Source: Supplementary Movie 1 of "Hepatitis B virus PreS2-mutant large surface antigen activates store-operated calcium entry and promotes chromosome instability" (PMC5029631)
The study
The authors use NeHepLxHT cells, an immortalized human hepatic progenitor line, stably expressing a control SNAP tag, or SNAP-tagged wild-type or preS2-mutant hepatitis B virus large surface antigen (LHBS). They examine calcium handling, centrosome number, mitosis and chromosome number in these cells.

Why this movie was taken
It belongs to the time-lapse set used to follow individual cells through mitosis. Which of the cell lines is shown is not stated in the file, and no drug treatment is indicated. Single panel, grey-scale differential interference contrast (DIC), no fluorescent marker; 20x/NA 0.4 objective, 37°C, 5% CO2. Images were taken every 10 min; the printed clock runs from 0 to 150 min over 16 frames. White arrows mark the followed mother cell or its daughter cells, as appropriate. No scale bar is visible in the frames supplied.

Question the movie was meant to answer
How does the marked cell go through mitosis, with what changes in shape and timing, and what are the products of its division?

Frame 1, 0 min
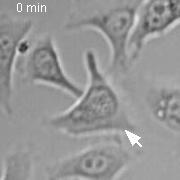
These are immortalized human hepatic progenitor cells growing as flat, separate cells, anchored to the substrate by focal adhesions and shaped by actin and microtubules. To divide, such a cell normally dismantles most of its adhesions, stiffens its actomyosin cortex and rounds up, giving the spindle room to form. Two centrosomes organize a bipolar spindle, the checkpoint holds anaphase until every kinetochore is attached, and a contractile ring then splits the cell in two. Extra centrosomes can produce multipolar spindles and unequal or more than two daughters. The study asks whether the viral large surface antigen, through calcium handling, disturbs this process. Because the cell line shown is not stated, the outcome here cannot be assigned to the antigen.

The marked mother cell has not yet rounded: it is still spread and polygonal, with a thick process on one side and tapered corners holding the substrate. Its large nucleus keeps a traceable boundary, so the envelope is probably intact. Its interior looks granular, without the crisp nucleoli seen in the neighbour below, which fits late G2 or early prophase, when chromatin condenses and nucleoli disperse. Unlabelled DIC cannot confirm that, nor show centrosomes. The neighbours are also spread, interphase-like cells.

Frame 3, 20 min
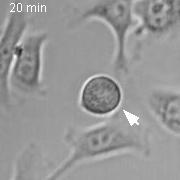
The mother cell has entered mitosis, going from spread to spherical within 20 minutes, which supports the earlier reading of late G2 or prophase. It released the substrate in steps: by 10 min the thick process was gone and the body had domed up, still held by one thin tail and a short corner; by 20 min these too were withdrawn, save a slight point where the tail had been. In other animal cells, CDK1 drives this by dissolving focal adhesions, while RhoA-driven myosin tenses the cortex against rising internal pressure. The smooth, unblebbed edge fits such even tension and argues against apoptotic shrinkage.

A nuclear boundary can no longer be traced in the granular interior, so the envelope has probably broken down and the cell is in prometaphase, though rounding also obscures it. No metaphase plate is discernible, and spindle polarity remains unknown. The neighbour below stays spread with distinct nucleoli, so the rounding is not a culture-wide detachment.

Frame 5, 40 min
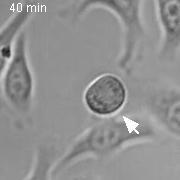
The mother cell is probably passing from metaphase into anaphase. By 30 min the last adhesive point had gone and the cell was nearly a perfect sphere, with a faint, steep dark band across its middle that may be the metaphase plate, which would mean chromosomes had aligned about 10 minutes after full rounding. By 40 min that band is gone: the centre is clearer, coarse granules gather at two opposite ends, and one flank between them has flattened.

This fits chromosomes separating after the checkpoint released APC/C, with RhoA-driven myosin starting to tighten the equator. But the granules could instead be organelles excluded from a spindle still in metaphase, and only a furrow would settle it. The two-ended arrangement favours a bipolar spindle, though a third pole out of focus cannot be excluded.

The neighbour on the left keeps its nucleoli while drawing one end into a tail and shifting its body away from it, as a migrating interphase cell does.

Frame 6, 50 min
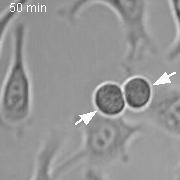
The mother cell has completed furrow ingression and is now two round daughters pressed together, with a continuous boundary between them. This all happened within one 10-minute interval, so the cell was very probably in anaphase at 40 min, as suspected. The daughters separate along an axis within about 15° of the perpendicular to the dark band at 30 min, as expected if that band was the metaphase plate.

Underneath, the central spindle and astral microtubules would have focused RhoA at the equator, where an actomyosin ring pinched the cortex inward. A midbody bridge probably still joins the daughters: in other animal cells ESCRT-III cuts it much later, and DIC at this scale does not resolve it.

Only two daughters are seen, one about 15% larger in outline. Treated as spheres, they account for roughly nine-tenths of the mother's volume, a rough estimate that leaves little room for a hidden third cell of similar size. This favours bipolar division, though volume says nothing about equal chromosome sharing. About 30 minutes from rounding to cleavage argues against a prolonged checkpoint arrest. Neither daughter has respread, and neither shows a clear nucleus.

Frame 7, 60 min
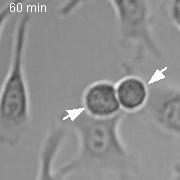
The daughters are starting to leave mitosis, the larger one probably ahead of its sister. It has lengthened along the division axis and lost its roundness, and its flank now moulds around the smaller daughter, which has become slightly more spherical. An interface bulging into one cell means that cell has the lower pressure. Part of this could follow from size alone, since a smaller sphere with the same cortical tension holds a higher pressure. But the size difference was already there at 50 min without this bulge, so falling tension in the larger daughter, as CDK1 substrates are dephosphorylated and myosin relaxes, probably contributes. The larger daughter could also be making its first new adhesions, but no lamella is visible, so respreading has not clearly begun.

Its interior is now lighter, with a few dark spots. That could be a nucleus reforming around decondensing chromatin, but no envelope outline or definite nucleoli can be traced. The smaller daughter shows neither.

The sisters remain in contact with a distinct boundary, and no furrow regression or third daughter appears, supporting bipolar division. Abscission remains unresolved.

The left neighbour has stretched its trailing tail while a thin lamella spreads ahead of its body, strengthening the migration reading.

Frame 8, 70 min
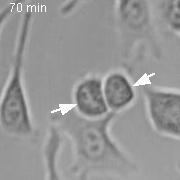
Both daughters are now leaving mitosis, so the smaller one has caught up with the sister that seemed ahead at 60 min. The smaller daughter has lost its sphere and formed a blunt outer corner, and the boundary between the two is longer and less curved. This fits cortical tension falling in both as CDK1 substrates are dephosphorylated, with the pressure difference between them shrinking. The corner may be an early adhesion site, but neither daughter has a clear lamella yet.

The smaller daughter's interior has cleared around a discrete dark spot, and the larger holds dark spots in a paler area. These are probably nucleoli returning in reforming nuclei, although no complete envelope can be traced and vesicles could look similar. There are still only two daughters, with a distinct boundary; abscission remains unresolved.

The right-hand neighbour has drawn in its spread margin and thickened, obscuring its nucleus. That could be ordinary retraction or early mitotic rounding.

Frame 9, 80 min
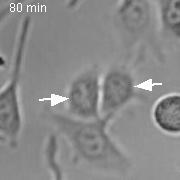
Both daughters have begun respreading, the step that was not yet clear at 70 min. Their outer flanks have lost the bright rim of a tall, rounded cell and now slope into the substrate, and the smaller daughter sends a thin, pale skirt out beyond its blunt corner, which supports reading that corner as an early adhesion site. In other cells, falling CDK1 activity lets integrin adhesions reassemble while Rac and Arp2/3 drive lamellae outward.

Flattening is polarized: the sisters remain steep and bright-edged where they face each other. Their boundary is now almost straight, suggesting that their pressures have nearly equalized. One short stretch of that bright boundary is interrupted, as if a narrow strand of cytoplasm crossed it. This is where a midbody bridge could lie, though simple cell contact would look the same. Dark spots persist in both paler interiors, strengthening the nucleolus reading, though no complete envelope can be traced.

The right-hand neighbour has become a smooth sphere, so its thickening at 70 min was probably early mitotic rounding, as quick as the marked mother's.

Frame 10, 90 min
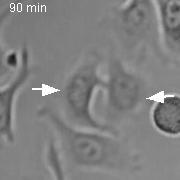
The daughters have pulled apart and flattened along the faces they shared, so respreading now includes the sides that were still steep at 80 min. The straight boundary has opened into a pale gap with curved edges. One daughter has become a long crescent, and the other has drawn out a tapered end, while thin margins extend around both. New integrin adhesions and actin-driven lamellae probably let each cell pull against the substrate and away from its sister.

A short, narrow strand still crosses the gap. This is the best candidate yet for the midbody bridge, with abscission still pending, although a retraction fibre or residual cell contact could look similar. With the cells thinner, an oval nuclear outline around a dark spot is emerging, clearest in the right-hand daughter, which strengthens the reading of one reformed nucleus with nucleoli in that cell. There are still only two daughters.

The left neighbour has shortened its tail, as expected when a migrating cell releases its rear. The right-hand neighbour stays round and undivided.

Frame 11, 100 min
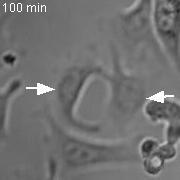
The daughters are still spreading and moving apart, and their adhesions probably now bear enough traction to hold each cell away from its sister. The cell-free gap has widened mainly because the left daughter moved outward, bending into a thin-limbed crescent around an oval nucleus. The right daughter is now so flat that its nucleus is barely traceable, with a thin process extending away from its body.

The sisters still meet across the top of the gap, but the narrow strand seen at 90 min has become a broader, arched connection with a small dark thickening along it. This could be a midbody bridge stretched between overlapping lamellae, or simple cell contact, so abscission remains unproven.

The right-hand neighbour has abruptly changed from a sphere into two groups of lobes and globules joined by a narrow neck. This comes 20–30 minutes after it rounded, close to the marked mother's own time from rounding to cleavage, so cytokinesis with violent cortical blebbing fits. Apoptotic blebbing would also produce globules and cannot be excluded, particularly as part of the cell lies out of view.

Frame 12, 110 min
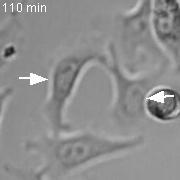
The left daughter is changing from a bent crescent to a straighter, elongated cell. The limb that curved under the gap has withdrawn its tip from beneath it and now points as a broad process toward the neighbour below, with a thin skirt at its flank, while the nucleus has moved the opposite way. This fits a rear beginning to follow a migrating cell, with actomyosin tension straightening the limb and the gap widening as the cell moves outward.

Each daughter now shows one oval nucleus, the left with an elongated dark body, probably a nucleolus. This supports rebuilt interphase nuclei, although sharper focus contributes to the clarity. There is no sign of a second nucleus in either.

The arched connection persists and has thinned on the left daughter's side, with the small dark knot still along it. That could be a midbody, but also a fold or overlapping edges, so abscission remains unproven.

The lobed right-hand neighbour now appears as a rounded mass with a second curved outline inside its edge, as two overlapping round bodies would give. If it is the same cell, its globules were reabsorbed rather than shed, which argues against apoptotic fragmentation and favours two rounded daughters lying partly over each other. A detached, drifting cell remains possible.

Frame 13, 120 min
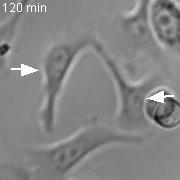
The daughters are pulling against the link that still appears to join them. Both cells' edges around the gap have straightened and the arch has sharpened into a peak, as cortex does when it is stretched between firm adhesions. The right daughter's body shifts only slightly while it draws out a long, thin arm to the peak, and the left daughter's body and nucleus have moved much further outward. The small dark knot has travelled with the connection just on the right daughter's side, which modestly favours a midbody over a passing fold. Abscission is still unproven 70 minutes after furrowing, which is not unusual: adherent human fibroblasts are reported to take 2–3 hours (PMC5823655).

The left daughter's lower process has narrowed into a tail and drawn away from the neighbour below, strengthening the reading of it as a trailing end. Its nucleus is a clear oval with a compact nucleolus, supporting interphase.

The right-hand neighbour now shows two round outlines overlapping more clearly, which favours two rounded daughter cells, although lobes of a single cell remain possible.

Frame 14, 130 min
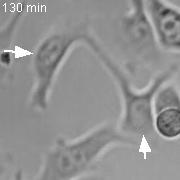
The left daughter is migrating away from its sister, and its rear is following: the lower tail has shortened and moved up as the nucleus advanced outward. Myosin contraction and release of rear adhesions probably drive this.

The right daughter appears held at several sites. It has extended a second thin arm on the side away from its sister, and its edge between the two arms has pulled into a smooth concave arc, as contractile cortex does between adhesions. Each daughter still shows one oval nucleus with nucleolar material.

The link between the sisters has stretched as their nuclei moved further apart, to between two and three mother-cell diameters. Its outline can still be followed, but its core fades almost to background over a short stretch on the right daughter's side, so the sisters have not visibly separated and yet an unbroken bridge is not proven. The small knot is no longer distinct, which weakens the midbody reading, though focus could hide it.

The right-hand neighbour has resolved into a sharp-edged sphere against a second, elongated body. The sphere has about half the volume of the rounded cell seen at 80–90 min, as a daughter should, so two daughters, one already respreading, are the likeliest reading. A rounded cell lying over an unrelated one is not excluded.

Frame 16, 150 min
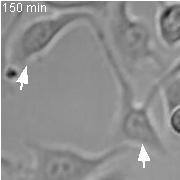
The division ends with two mononucleate, spreading daughters, still apparently linked 100 minutes after furrowing. The left daughter's tail thinned by 140 min and was gone by 150 min, completing the rear release. Its body has moved further from its sister, with a broad, thin margin on the outer side, probably a lamella supplying traction.

The right daughter has gathered into a compact body around one nucleus with a nucleolus. Its two arms have lengthened, the notch between them has deepened, and a third process has appeared on the far side, as when myosin tension pulls between several adhesions. Its body has also shifted away from its sister, though less than the left daughter's.

The link is longer and can still be followed, but it is very faint over a short stretch at 140 min, so its continuity is likely, not proven. A strong dark knot lies on the right daughter's side of the peak at 150 min. At 140 min the clearest thickening sat closer to the right daughter's body, so one travelling midbody has not been followed, and the knot gives only modest support. Abscission is not shown, and a retraction fibre remains possible.

The shape changes and timing fit a prompt bipolar mitosis. DIC cannot show centrosome number or equal chromosome sharing, and the unstated cell line prevents conclusions about the antigen.

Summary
A hepatic progenitor spreads by coupling actomyosin to adhesions. To divide, it gives up that shape, stiffens its cortex, segregates chromosomes on a spindle, pinches at the equator, then rebuilds adhesions; this machinery is known from other cells and was not labelled here. The marked mother was spread with a traceable nucleus at 0 min, nearly round by 20 min and spherical at 30 min, with a possible metaphase plate nearly perpendicular to the later division axis. At 40 min its granules lay at two ends, and by 50 min furrowing had produced two round daughters. They softened at 60–70 min, began respreading at 80 min and pulled apart from 90 min, as expected when CDK1 activity falls and integrin adhesions return. By 110 min each had one visible oval nucleus. The left daughter then migrated, releasing its tail by 150 min, while the right moved about half as far and drew out thin arms. A thin link, possibly a midbody bridge, still appeared to join them at 150 min.

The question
The movie partly answers the question. It shows shape and timing clearly, to within 10 minutes: rounding (0–20 min), about 30 minutes from near-complete rounding to cleavage (20–50 min), and respreading from 80 min. Division yields two daughters of similar size (one about 15% larger in outline at 50 min), each with one visible nucleus (110–150 min). This favours prompt, bipolar mitosis without prolonged checkpoint arrest or furrow regression. The paper's other movie, also of unstated line, shows what the alternative looks like: a cell round at 30 min splits into three clear daughters by 70 min, so a third daughter of that kind would have been seen here. Its 40 minutes from rounding to cleavage is too close to 30 to separate with 10-minute sampling. Metaphase (30 min) and anaphase (40 min) are inferred, and abscission is not shown. DIC cannot reveal centrosome number, spindle poles or equal chromosome sharing. With one cell of unstated line and no identified control, nothing can be concluded about LHBS or calcium.

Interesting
1. The sisters appear linked 100 minutes after furrowing, with a small dark knot along the link (100, 110, 120 and 150 min, indistinct at 130, displaced or absent at 140) and a very faint stretch beside it. This could be normal late abscission, a delay caused by tension or trapped chromatin, or a retraction fibre. Bridge tension does delay abscission in HeLa cells (PMC9730121). My confidence in a midbody bridge is modest. Live tubulin, CHMP4B and DNA labels, with longer imaging, would test it.

2. The sisters behave differently: the slightly larger, left daughter softened first (60 min) and later moved about twice as far from 110 to 150 min as the right one. Unequal inheritance of cortex, adhesions or centrosome age could contribute, but so could neighbours. The difference is clear, its cause a guess. Many sister pairs on micropatterns, with centrosome and myosin labels, would help.

3. The right-hand neighbour was spherical at 80–90 min, lobed at 100 min, two overlapping round outlines at 110–120 min, and from 130 min a sphere of about half the original volume beside an elongated body. A blebbing cytokinesis, with one daughter respreading first, is the likeliest reading, with moderate confidence; a dying or drifting cell is not excluded. A wider field with DNA and caspase reporters would distinguish them.

